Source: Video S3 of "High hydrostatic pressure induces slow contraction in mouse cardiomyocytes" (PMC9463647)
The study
The authors isolate living ventricular cardiomyocytes enzymatically from hearts of adult male C57BL/6J mice, place them in a pressure chamber on a microscope, and examine cell shape, sarcomere length and intracellular calcium under raised hydrostatic pressure.

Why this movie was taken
It belongs to a pressure series (0.1, 5, 10 and 20 MPa) recording cell morphology. The cell is in normal Tyrode solution at room temperature (23–25°C). It is a single-panel, grayscale bright-field image with a 40× objective; there is no fluorescent marker. The fine striped pattern is the sarcomeres. Images were taken at 1 frame per second; the printed clock (min:s) runs from 00:00 to 03:00. Playback is 25× speed. Scale bar 20 µm. The exact moment of pressure application relative to the clock is not stated.

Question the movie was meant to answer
Does the shape or size of the cardiomyocyte change under this pressure, and if so, how and with what time course?

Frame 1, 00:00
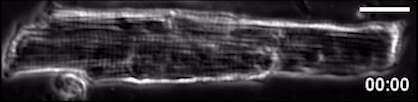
This is an adult mouse ventricular cardiomyocyte, freed by enzymes from its neighbours and at rest, with its contractile machinery apparently relaxed. Parallel myofibrils fill the cell, and the fine cross-stripes, regular and aligned across many of them, are their sarcomeres, about 1.9 µm each. Against the scale bar the cell is roughly 160 µm long, and 25–30 µm wide before it narrows to about 20 µm beyond a step. That is toward the long end for one mouse myocyte, although other cells in this pressure series are of similar length. The curved boundary at the step could be a former intercalated-disc site or a junction with a second, still attached cell. The blunt, stepped ends fit surfaces that once coupled to neighbours.

In such cells, an action potential normally opens L-type calcium channels, the sarcoplasmic reticulum releases more calcium, and calcium on troponin lets myosin pull on actin. SERCA and sodium–calcium exchange then clear calcium, and titin helps restore length.

Hydrostatic pressure pushes equally from all sides. Water shrinks only about 0.4% in volume at 10 MPa, so a large change of shape would have to come from the cell itself, probably from altered calcium handling or crossbridge activity. The elongated form, clear striations and lack of obvious hypercontracture or extensive blebbing suggest a viable cell. One still cannot show whether it is quiescent, or whether pressure is already on.

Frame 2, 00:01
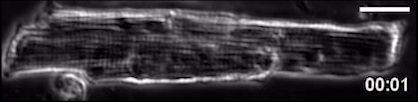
The cell stays at rest over this second: its ends, its side borders and the step partway along hold their positions, and the sarcomere stripes keep their spacing and alignment as far as can be resolved. This fits a cell whose resting calcium is low enough for troponin and tropomyosin to keep most myosin off actin, with titin and the microtubules probably helping to hold its length.

Two frames one second apart do not prove quiescence. In mouse myocytes at room temperature a twitch usually rises and relaxes within a few hundred milliseconds, so a complete beat could fall between them. They do argue against a sustained contracture or a slow calcium wave already deforming the cell. If pressure is already on, it has not produced a visible shape change during this interval; if not, this is the baseline for judging later shortening.

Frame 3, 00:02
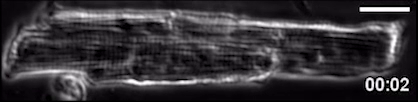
The cardiomyocyte has just begun to shorten. In this one second its two ends draw together by about 0.8 µm, roughly half a percent of its length, and the mean sarcomere spacing falls from about 1.91 to 1.90 µm. The cell also grows about 0.3 µm wider. Ends approaching, stripes crowding and sides bulging together are what myosin pulling on actin would produce. The inward movement is graded along the whole cell, so no single region is contracting alone as a calcium wave would make it.

A second movement is superimposed. The cell and the small rounded body beside it both shift sideways by about half a micrometre, so the preparation itself moved relative to the camera, and the slight change in sharpness suggests a shift of focus. Pressure loading can flex a chamber and could cause such a jolt, so pressure probably arrived between 00:01 and 00:02, although the frames do not record it. The coincidence makes a pressure response likely, but one second cannot yet separate a sustained pull from the start of a twitch.

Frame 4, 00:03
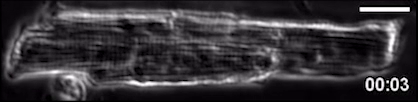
The cardiomyocyte is now shortening at its fastest: the ends close by a further 2 µm in this second, bringing the loss to about 2.8 µm, or 1.7% of cell length. The blunt end moves in by about 1.2 µm and the far end by about 0.7 µm. The region near the step stays nearly in place, with displacement growing toward both ends. Unlike the shared sideways shift, this convergence cannot be drift, although the cell also tilts by a fraction of a degree.

The sarcomeres account for it. Their mean spacing drops from about 1.90 to 1.86 µm while the stripes stay aligned, with no local bunching. The cell also becomes 0.4–0.8 µm wider than at rest, as expected when the myofibrils shorten without losing volume. Uniform compression at 10 MPa should remove only about 0.2 µm and would narrow the cell, so active crossbridge pulling is more likely.

Either calcium has reached troponin or pressure has changed crossbridge behaviour directly; bright-field cannot separate these. At about 1% per second the shortening is much slower than a normal twitch upstroke, but persistence is still the test.

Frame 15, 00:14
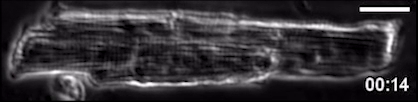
The cardiomyocyte keeps shortening and does not relax, so the early loss of length was not a snapshot of a twitch. Over 11 s the blunt end creeps in by about 0.8 µm and the far end by about 0.6 µm, with most of this in the first few seconds and no rebound in any frame. The total loss is now about 4.2 µm, some 2.6% of cell length. Mean sarcomere spacing has fallen to about 1.84 µm, from 1.91 µm at rest.

The cell remains about 0.7–0.9 µm wider than at rest in its broad part, close to 3%, and its inner myofibrils have also spread apart. Shorter and wider together fit myofibrils that contract at roughly constant volume, and fit neither uniform compression nor a simple change of magnification.

The stripes remain aligned, with no travelling band of crowding, so a weak, sustained pull shared among many sarcomeres fits better than calcium waves or hypercontracture. Crossbridges are probably working slowly against titin and microtubules. In relaxed skeletal muscle fibres, 10 MPa does not change resting tension (PMC10003533), so this heart cell either has some basal thin-filament activation or responds differently.

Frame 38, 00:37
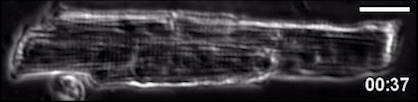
The cardiomyocyte keeps its reduced length and goes on shortening, but far more slowly. Over 23 s the ends close by only about 0.4 µm, against 2 µm in the single fastest second, and the mean sarcomere spacing edges from about 1.841 to 1.838 µm. The total loss is about 4.6 µm, or 2.8%, and neither end moves back out. Cell width no longer grows.

A quick step followed by a slow creep suggests that a weak crossbridge pull is now nearly matched by titin, microtubules and any grip on the chamber floor, and that the small remaining imbalance lets the cell yield gradually. Crossbridges can keep cycling on ATP under this near balance and need not be frozen. The aligned stripes and smooth borders argue against hypercontracture, and no regional bunching or twitch appears in any frame.

The slow phase does not reveal whether calcium has settled slightly higher or pressure itself alters the myosin–actin interaction. Re-lengthening after decompression would show whether the change is reversible.

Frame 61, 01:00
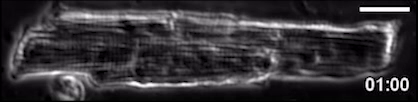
The cardiomyocyte continues its slow creep: over these 23 s the ends close by roughly another 0.3 µm, bringing the loss to about 4.9 µm, or 3%. The inward movement is still graded along the cell and small near the step, so this is slight further shortening and not drift. Cell width stays the same, and the sarcomere stripes remain aligned at a mean spacing of about 1.835 µm.

The persistence is informative. A brief calcium release would normally be cleared by SERCA and sodium–calcium exchange within seconds, letting titin re-extend the cell, so whatever sustains the pull is probably still acting. That could be a slightly higher steady calcium level or a lasting pressure effect on myosin and actin. Severe calcium overload or rigor from ATP loss would be expected to speed the shortening up, whereas this cell is slowing down. Friction with the chamber floor may hinder re-lengthening, but friction alone would not carry the ends farther inward.

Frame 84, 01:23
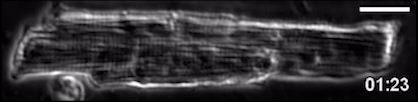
The cardiomyocyte creeps on very slowly, the ends closing by about 0.2 µm over another 23 s, for a loss of about 5.1 µm. Neither end recoils, the width is steady, and the sarcomere stripes stay aligned.

The shortening now runs at about half a micrometre per minute, hundreds of times slower than its fastest second. The balance between crossbridge pull and the elastic and frictional loads is therefore close but not complete. Viscous yielding of titin, microtubules or the floor contact under a constant pull could give such a tail. So could a slow rise in calcium: if pressure slowed the sodium–potassium pump, sodium would build up and sodium–calcium exchange would remove less calcium. The movie does not choose between these, but it shows no acceleration of the kind expected from runaway overload. The smooth borders, without obvious blebs, also give no sign of membrane failure. A brief twitch between frames remains possible.

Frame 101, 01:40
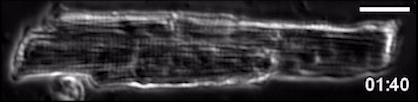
The cardiomyocyte stays shortened and pivots slightly. Between 01:32 and 01:33 it tilts by about 0.15°, its blunt end swinging sideways by a few tenths of a micrometre, while the rounded body beside it does not move, so the cell itself shifted. Its length does not change in that second, which argues against a twitch; probably a weak contact with the chamber floor slipped under the continuing pull. Over the whole 17 s the ends close by a further 0.2 µm.

The sarcomere stripes remain aligned across neighbouring myofibrils, so the Z-disc lattice, and probably the desmin links that keep it in register, show no visible damage at this pressure. Nothing here suggests collapse of the internal skeleton, although bright-field would not show microtubule loss directly. The cell's width is also steady, which argues against marked swelling from failing ion pumps. A stable, low-level crossbridge pull in a structurally intact cell remains the best reading, with its trigger still unresolved.

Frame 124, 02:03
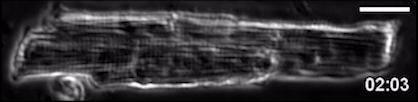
The cardiomyocyte stays shortened and still creeps inward, by about 0.2 µm over these 23 s, for a loss of about 5.5 µm, or 3.4%. Width is steady, the stripes stay aligned at about 1.83 µm, and the slight tilt taken up earlier is kept. This slow phase has now lasted nearly a minute and a half, far longer than the early fast shortening.

If cycling crossbridges produce this pull, they are spending ATP continuously, so mitochondria are probably matching that modest cost. An energy shortfall would be expected to lead eventually to rigor and faster shortening, and no acceleration appears. The cell also shows no adaptation toward its old length, as it might if it gradually extruded the extra calcium. The stimulus therefore probably persists; adhesion to the floor could hold back recoil but would not by itself shorten the cell. Without a visible decompression, reversibility remains untested.

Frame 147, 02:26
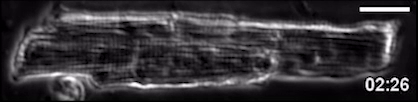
The cardiomyocyte remains shortened, and its ends close by only about 0.1 µm more over these 23 s, near the limit of what can be followed. The sarcomere stripes stay aligned at a mean spacing of about 1.83 µm, and the cell keeps its width. No recoil appears, so the slow shortening is still fading and has not reversed.

This steadiness also bears on the sarcoplasmic reticulum. If resting calcium had risen enough to overload that store, ryanodine receptors would probably begin to open spontaneously and send calcium waves along the cell, bunching sarcomeres as they passed. No frame shows such bunching or a twitch, so any rise in calcium is probably modest. However, a wave can cross a myocyte in one or two seconds and a twitch is briefer still, so one frame per second could miss a rare event. Pressure acting directly on myosin and actin, without added calcium, remains equally compatible with this quiet, maintained shortening.

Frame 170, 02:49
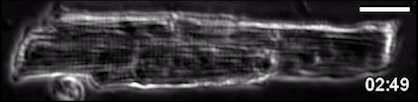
The cardiomyocyte stays shortened, its ends closing by about another 0.1 µm over these 23 s, with stripes aligned and width unchanged.

The recording is now almost over, and the time course is clear: a fast loss of length within the first few seconds, then more than two minutes of slow, decelerating creep, reaching about 5.7 µm or 3.5% in total. The cell shows neither runaway contracture nor recovery, so a mild, sustained activation of the contractile machinery remains the likeliest reading. An optical scaling change caused by pressure does not fit, because the cell became shorter and wider at the same time, which a change of magnification cannot do. A focus change does not fit as the main cause either, because the sarcomere spacing itself fell by more than 4%, and did so on both sides of the internal step. With no visible re-lengthening, the movie so far shows a maintained change but not whether it is reversible, and calcium remains unmeasured.

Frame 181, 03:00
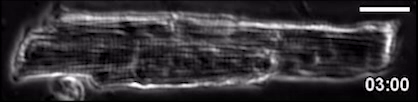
The cardiomyocyte ends the recording at its shortest, the last 11 s adding only about 0.1 µm. The sarcomere stripes stay aligned, and no blebbing or local bunching appears.

For this cell, the movie's answer is that it becomes about 5.8 µm (3.6%) shorter and, in its broad part, 0.7–1.0 µm (about 3%) wider. About half of the shortening occurs by 00:03 and almost three-quarters by 00:14; the rest accumulates as a slow creep without visible recovery or damage. Mean sarcomere spacing falls by about 0.09 µm, from 1.91 to 1.83 µm, whereas an unloaded mouse myocyte typically shortens several percent or more in a full twitch lasting under a second. Weak, sustained crossbridge activation therefore remains the likeliest cause.

The clock does not mark when loading began, but the sudden shift of the preparation at 00:02, just as shortening starts, probably does. A calcium indicator would test for raised calcium, a myosin inhibitor would test whether crossbridges are needed, and decompression would test reversibility.

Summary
An adult mouse ventricular myocyte shortens when myosin pulls on actin in sarcomeres repeated along its length. Calcium on troponin permits this pull, SERCA and sodium–calcium exchange normally end it, and titin helps restore length. The cell starts relaxed, with sarcomeres in register at about 1.91 µm (00:00). At 00:02 the whole preparation shifts by about half a micrometre and shortening begins. It is fastest from 00:02 to 00:03, when the ends close by 2 µm, and the loss reaches 2.8 µm by 00:03 and 4.2 µm (2.6%) by 00:14. The cell then creeps on ever more slowly, to 4.6 µm at 00:37 and 5.8 µm (3.6%) at 03:00, when sarcomeres measure about 1.83 µm. The broad part of the cell widens by 0.7–1.0 µm, mostly by 00:03. No re-lengthening, twitch, hypercontracture, blebbing or sarcomere bunching is visible, and at 01:33 the cell pivots slightly without changing length. A weak, sustained crossbridge pull against titin, microtubules and perhaps floor adhesion probably explains this, because uniform compression would remove only about 0.2 µm and would not widen the cell. A focus change accompanies the onset but cannot account for the closer sarcomere spacing.

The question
Largely answered for this cell. It becomes about 3.6% shorter and, in its broad part, about 3% wider, while its general form and sarcomere alignment persist: compare 00:01 with 00:03 for the fast step, 00:14 for its end, and 00:37 with 03:00 for the slow creep. Some of the apparent widening may come from focus, and volume cannot be measured. Pressure probably arrived between 00:01 and 00:02, because an early jolt of the preparation also appears in the companion 5 and 20 MPa movies but not at 0.1 MPa. The 0.1 MPa cell does not shorten (sarcomeres 1.85 to 1.87 µm), whereas the 20 MPa cell shortens clearly more than this one, so pressure is the likely cause. One cell per movie, without decompression, cannot show how general or reversible the response is, and the 10 MPa label is itself inferred.

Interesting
1. The step and internal boundaries could mark two still-coupled myocytes or one irregular cell. The transverse line becomes clearer from 00:02–00:03, but focus also changes, and companion cells are of similar length, so my confidence in a junction is low. Sarcomeres shorten by about 4% on both sides of the step, so if there are two cells both respond alike. Staining membrane, nuclei, N-cadherin and connexin-43 would test it.

2. The shortening has two phases, a few fast seconds and then a creep of roughly half a micrometre per minute. The creep could be viscous yielding under a constant pull or a slowly growing activation. I am confident of the two phases, but not of their cause. A companion movie captioned as 20 MPa with the myosin inhibitor BDM shows almost no shortening, which supports crossbridges as the motor. A companion calcium-dye recording, captioned as 20 MPa, shows no rise, which favours a route without a large calcium transient, although a small steady rise is not excluded. In relaxed skeletal fibres 10 MPa leaves resting tension unchanged (PMC10003533), so the heart cell may differ. Pressure steps on permeabilised myocytes at fixed calcium would separate these.

3. Sarcomeres stay aligned, without visible bunching, while their mean spacing falls by about 0.09 µm in all three regions that could be measured. Force therefore seems to be shared widely and not carried by a local contracture. Confidence is moderate to high for the shared shortening, lower beyond the step where the stripes are faint, and fast waves could be missed at one frame per second. High-speed imaging with regional analysis of stripe spacing would test it.

